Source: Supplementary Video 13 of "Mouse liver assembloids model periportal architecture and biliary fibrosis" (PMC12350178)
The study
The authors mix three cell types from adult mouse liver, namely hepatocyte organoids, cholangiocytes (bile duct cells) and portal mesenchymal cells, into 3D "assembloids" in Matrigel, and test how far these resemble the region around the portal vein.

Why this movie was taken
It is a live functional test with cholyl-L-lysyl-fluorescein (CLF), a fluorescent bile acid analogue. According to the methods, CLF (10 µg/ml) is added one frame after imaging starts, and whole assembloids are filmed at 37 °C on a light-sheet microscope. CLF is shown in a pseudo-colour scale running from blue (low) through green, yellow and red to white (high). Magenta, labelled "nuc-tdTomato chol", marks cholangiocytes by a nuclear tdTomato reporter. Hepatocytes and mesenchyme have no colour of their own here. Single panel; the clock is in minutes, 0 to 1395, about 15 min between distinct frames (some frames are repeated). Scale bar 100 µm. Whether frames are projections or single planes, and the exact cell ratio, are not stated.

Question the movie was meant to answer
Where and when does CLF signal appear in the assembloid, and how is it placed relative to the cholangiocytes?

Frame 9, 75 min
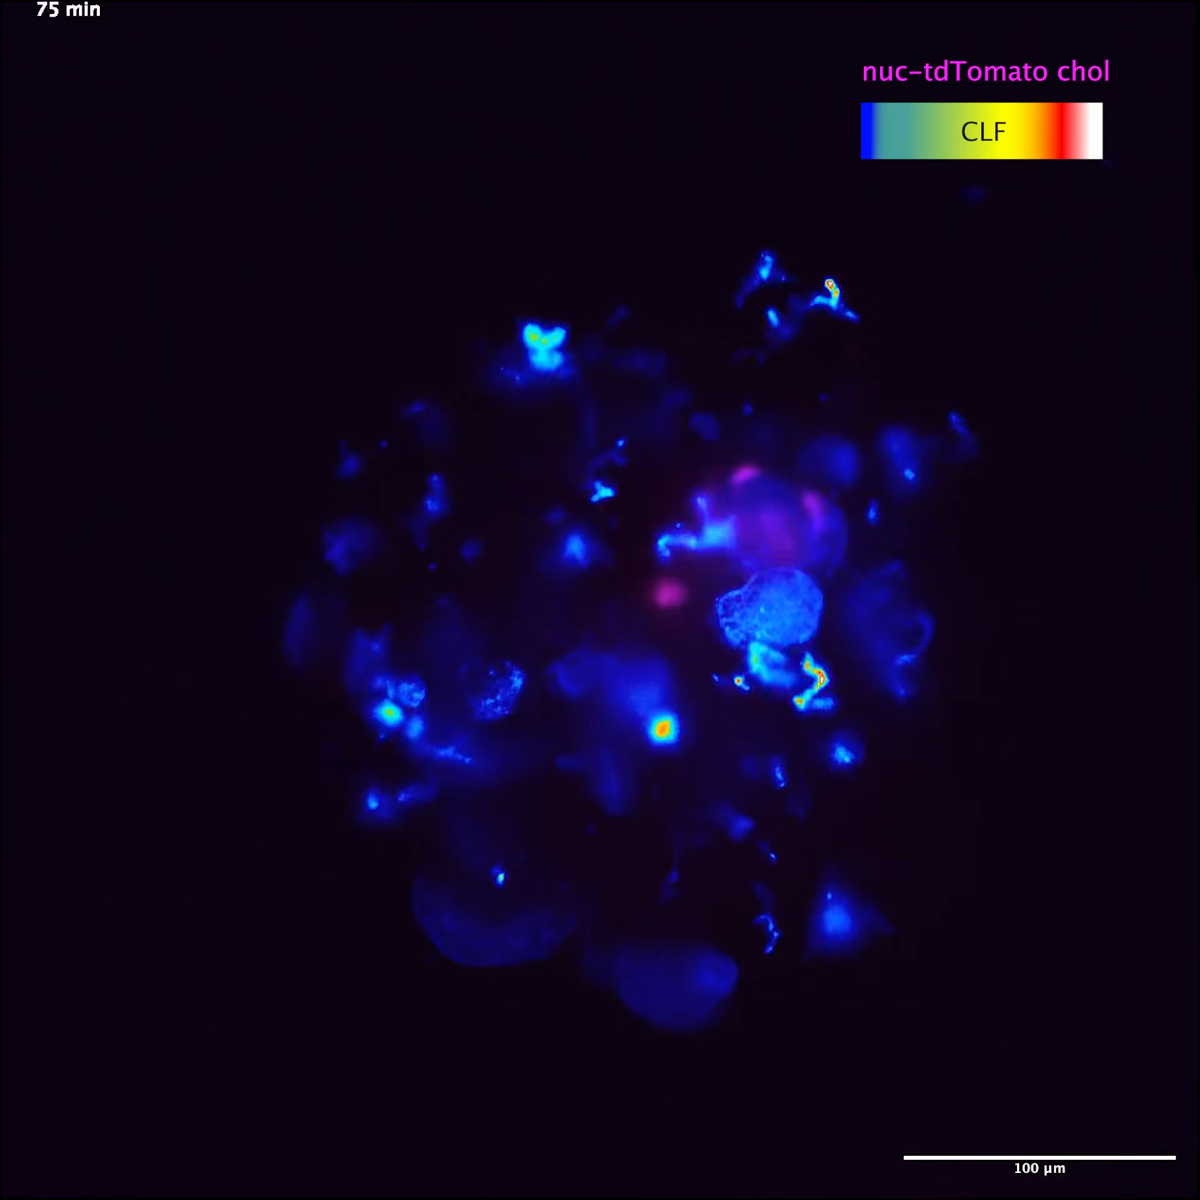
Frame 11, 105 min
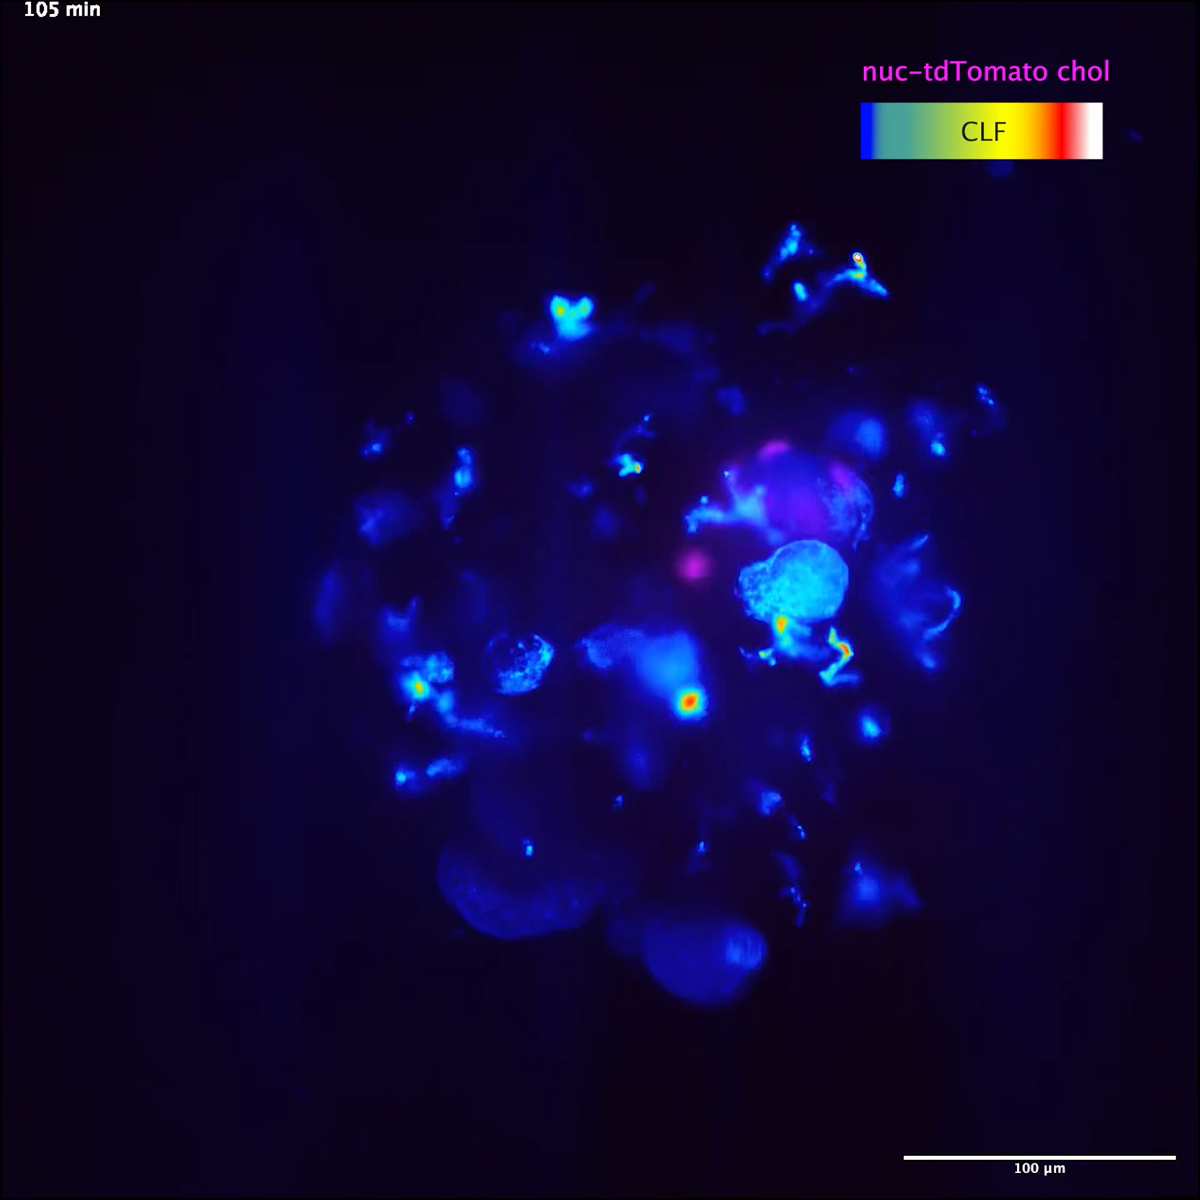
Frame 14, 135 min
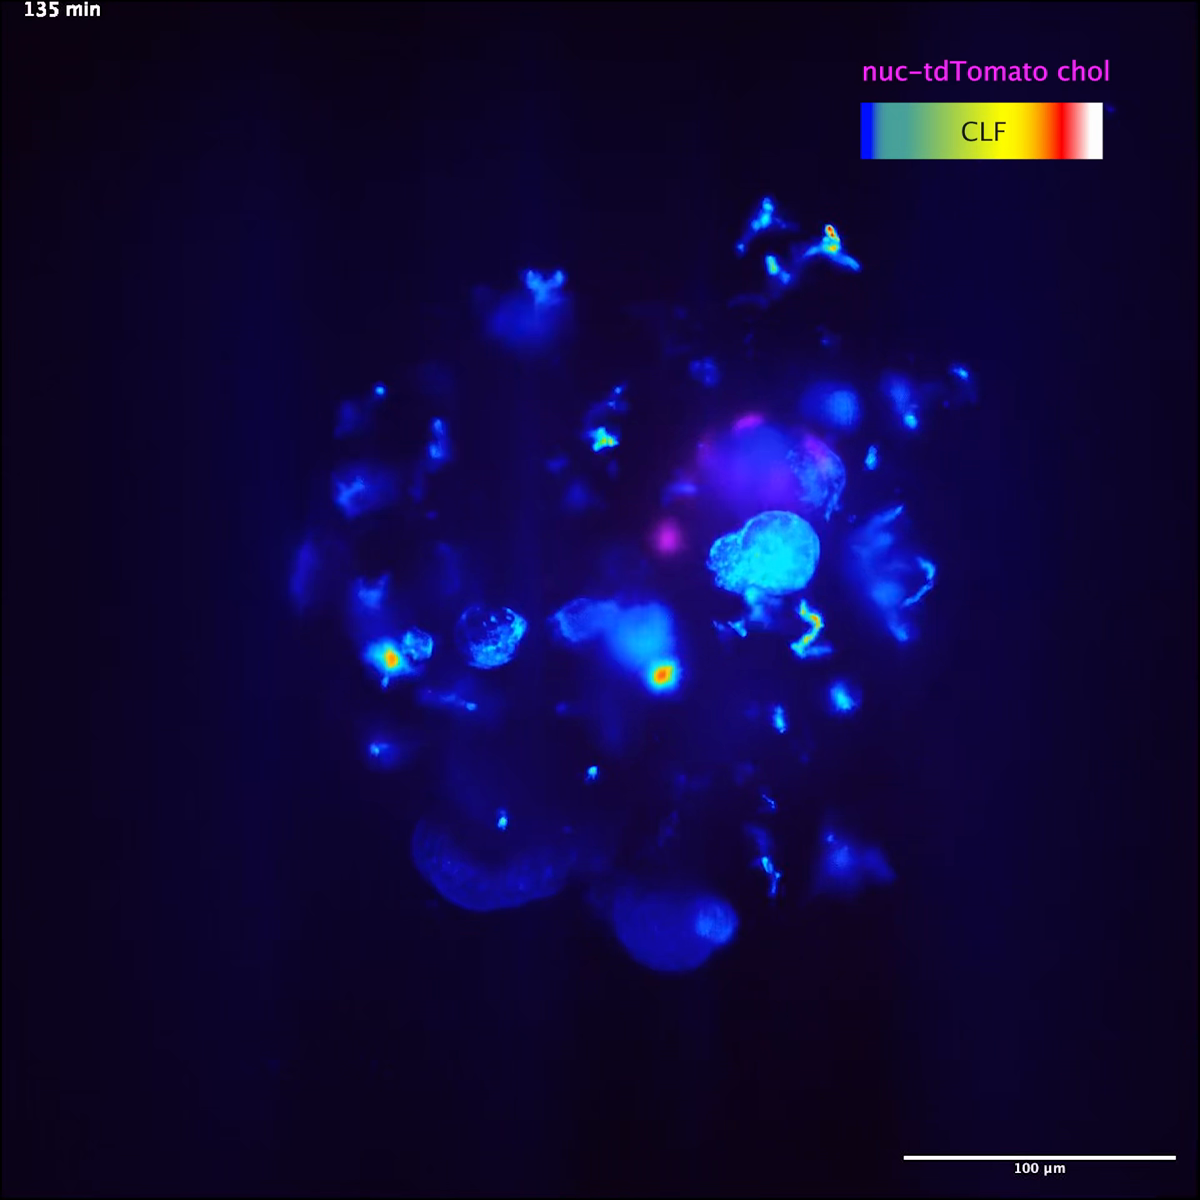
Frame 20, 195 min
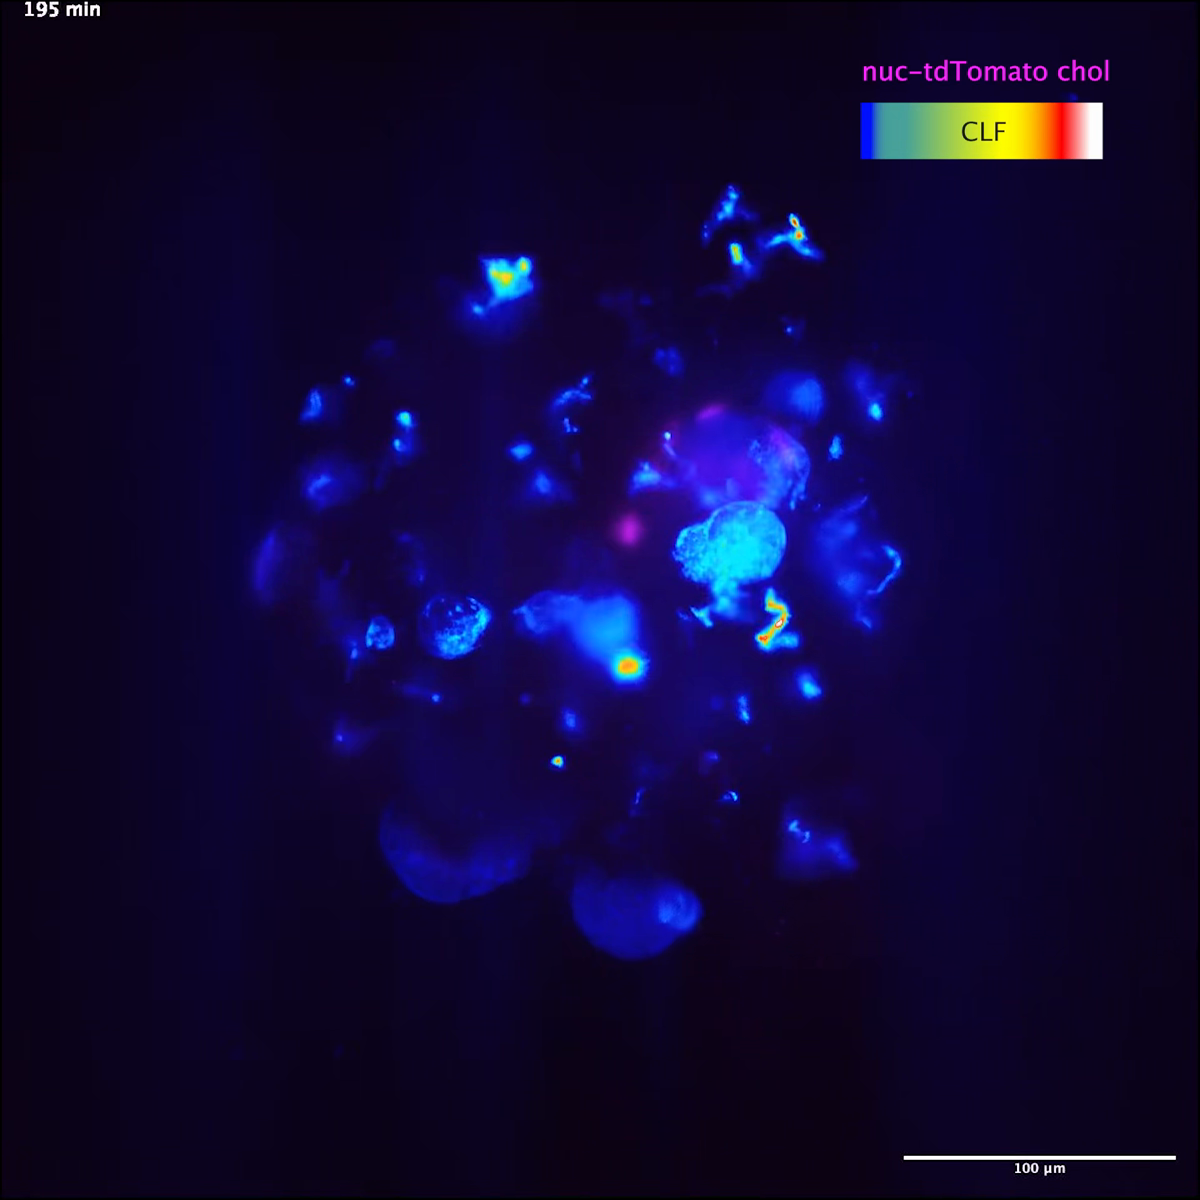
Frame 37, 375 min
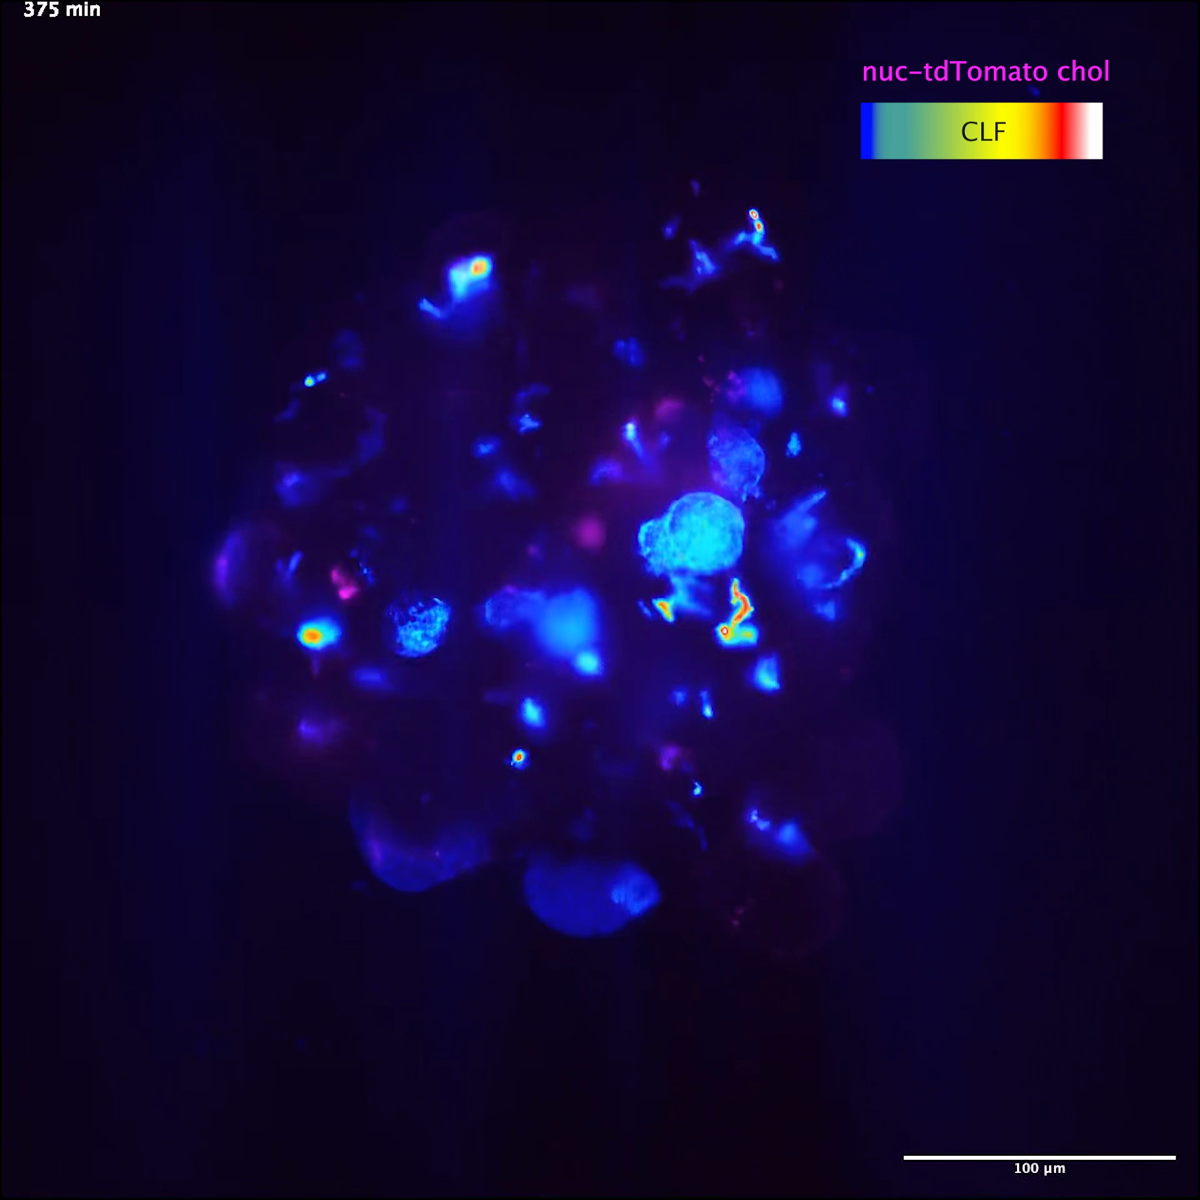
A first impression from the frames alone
One lumen repeatedly loses CLF quickly, refills more slowly and keeps its shape. Frames: by the notes, CLF in this zigzag structure falls near 60, 225, 420, 480-495, 930 and 1335 min and returns each time along the same bent path. Most losses take one or two 15-min steps. The refill after 930 min takes about 100 min, and the 1335 min fall is slower. The granular body and the neighbouring branch do not gain the lost dye in a matching way. Known: canaliculi can contract through actomyosin and leak through tight junctions. Inference: a fill-and-release cycle with a persistent wall and a low-resistance exit, perhaps a pressure threshold, on intervals of hours. The intervals are irregular, so this is not shown to be a clock.

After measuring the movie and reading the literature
Tiny bile channel empties and refills repeatedly
In one lab-grown piece of mouse liver, one narrow bile channel lost its fluorescent bile dye and refilled along the same bent path several times, although only one of eight losses passes every check that the channel had not simply moved out of view.

What is missing comes first. Telling true emptying from a change of depth needs z-stacks, and telling contraction from leak needs faster imaging with actin or junction markers and a ROCK inhibitor. None can be had from this movie, so cause is untested.

Bile canaliculi are narrow tubes between hepatocytes into which bile acids are pumped. In one assembloid, one bent lumen below a granular body gains and loses the bile acid analogue CLF eight times in 23 hours (60, 90, 225, 420, 480, 720, 930 and 1335 min). The clearest falls are 0.79 to 0.45 at 225 min and 0.95 to 0.42 at 930 min on an ordinal scale whose usual step is 0.04. Four of eight are large one-step losses; refilling is clearly slower in two. In all eight the main step is mostly confined to the lumen.

Only the 930 min fall passes every control: 1.4 pixels of movement, 2,079 lumen pixels losing CLF against 60 outside, an unchanged granular body, and a red-channel trace still marking the path. Two falls have evidence against them. At 60 min the surroundings matched worst of these steps and a side branch appeared; at 420 min a neighbour faded from 0.40 to 0.09 and outside loss exceeded lumen loss in the second step. A depth change is open for those.

The first description also needs narrowing. The filled profile thins at 930 min, the 1335 min fall is gradual, and the adjoining branch brightens at 60 and 90 min but not at 225, so transfer in some falls is possible.

In Video 12 the one duct lumen I traced fell and refilled once and then fell again, with a slow decline before each sharper drop and no position control. Automated dip counts in Videos 3, 14 and 16 were 3, 1 and 10, unvalidated, so absence elsewhere is not shown.

The best reading is episodic discharge by contraction or a transient exit. Spontaneous canalicular contractions that evacuate bile every 20-30 min are known in cultured human hepatocytes. What is left as new is a CLF record of one lumen in a 3D mouse assembloid with irregular gaps of about one to seven hours, and 15 min sampling could alias a faster rhythm. Fig. 3 and Extended Data Fig. 9 show filling only, and the text and review passages read do not report repeated emptying. MOESM1, Fig. 2 and Extended Data Figs 2, 6 and 11 were not opened. I score this as a modest new case of known canalicular dynamics.

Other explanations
(1) Lumen moves out of the displayed plane (projection or plane not stated): about 5% for 930, about 25-30% for 60 and 420, where outside correlation was lowest or a neighbour also dimmed. About 15% as the explanation of most falls.
(2) Fast contractions (20-30 min) sampled at 15 min: about 35% that they contribute to the irregular timing. Against as the whole story: bright stretches at about 840-915 and 1020-1215 min.
(3) Transfer to the adjoining branch or body: about 25% for some falls. Branch rises at 60 (0.30->0.44), 90 (0.46->0.64) and 930 (0.46->0.58, within its earlier range), body base turns orange at 405-420; but branch falls at 225 (0.45->0.35).
(4) Secretion pauses with steady drainage: about 15%; fits gradual falls (1335, and the slow declines in Video 12) better than 930.
(5) Bleaching, display rescaling, bad frames: about 2%; neighbours hold and CLF returns.
These overlap and do not sum to 100%.

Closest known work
Nearest, opened: PMC4867683: HepaRG and human hepatocyte canaliculi open and close spontaneously every 20-30 min, evacuate contents and need this for bile acid clearance; myosin light chain phosphorylation alternates every 30-45 min; tubular canaliculi cycle too. Same: repeated spontaneous evacuation. Left as new: one lumen followed with CLF in a 3D mouse assembloid, at irregular intervals of about 1-7 h between the main dips.
PMC8272035 (passages): drug-driven canalicular dilation linked to ZO-1 loss; no CLF fill-release cycle in the passages read.
PMC8185093 (passages): CLF reaches biliary lumens of tubular organoids at 30 min and 6 h; no cycle in the passages read.
PMC9930133 (opened by keyword, a check, no useful passage; abstract): apical bulkheads resist canalicular pressure.
Not opened: PMC13334853, PMC4743477.

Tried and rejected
Depth or movement: rejected for 930 min only; open for 60 and 420. Repeated frames: removed. Global display change: body constant from about 120 min on; it was still filling at 60 and 90. Regular clock: rejected, intervals between main dips about 165, 190, 60, 450 and 405 min, shorter if 90 and 720 are counted. Ring around the lumen: no dye gained. Other lumens in this movie: upper one loses CLF at about 630-705 min leaving magenta, lower one fills at about 900-1180 and collapses at about 1305 min; single falls seen by eye, not depth-controlled. Inverted magenta inside red/white CLF is ambiguous. Detector counts in Videos 3, 12, 14, 16 were not validated.

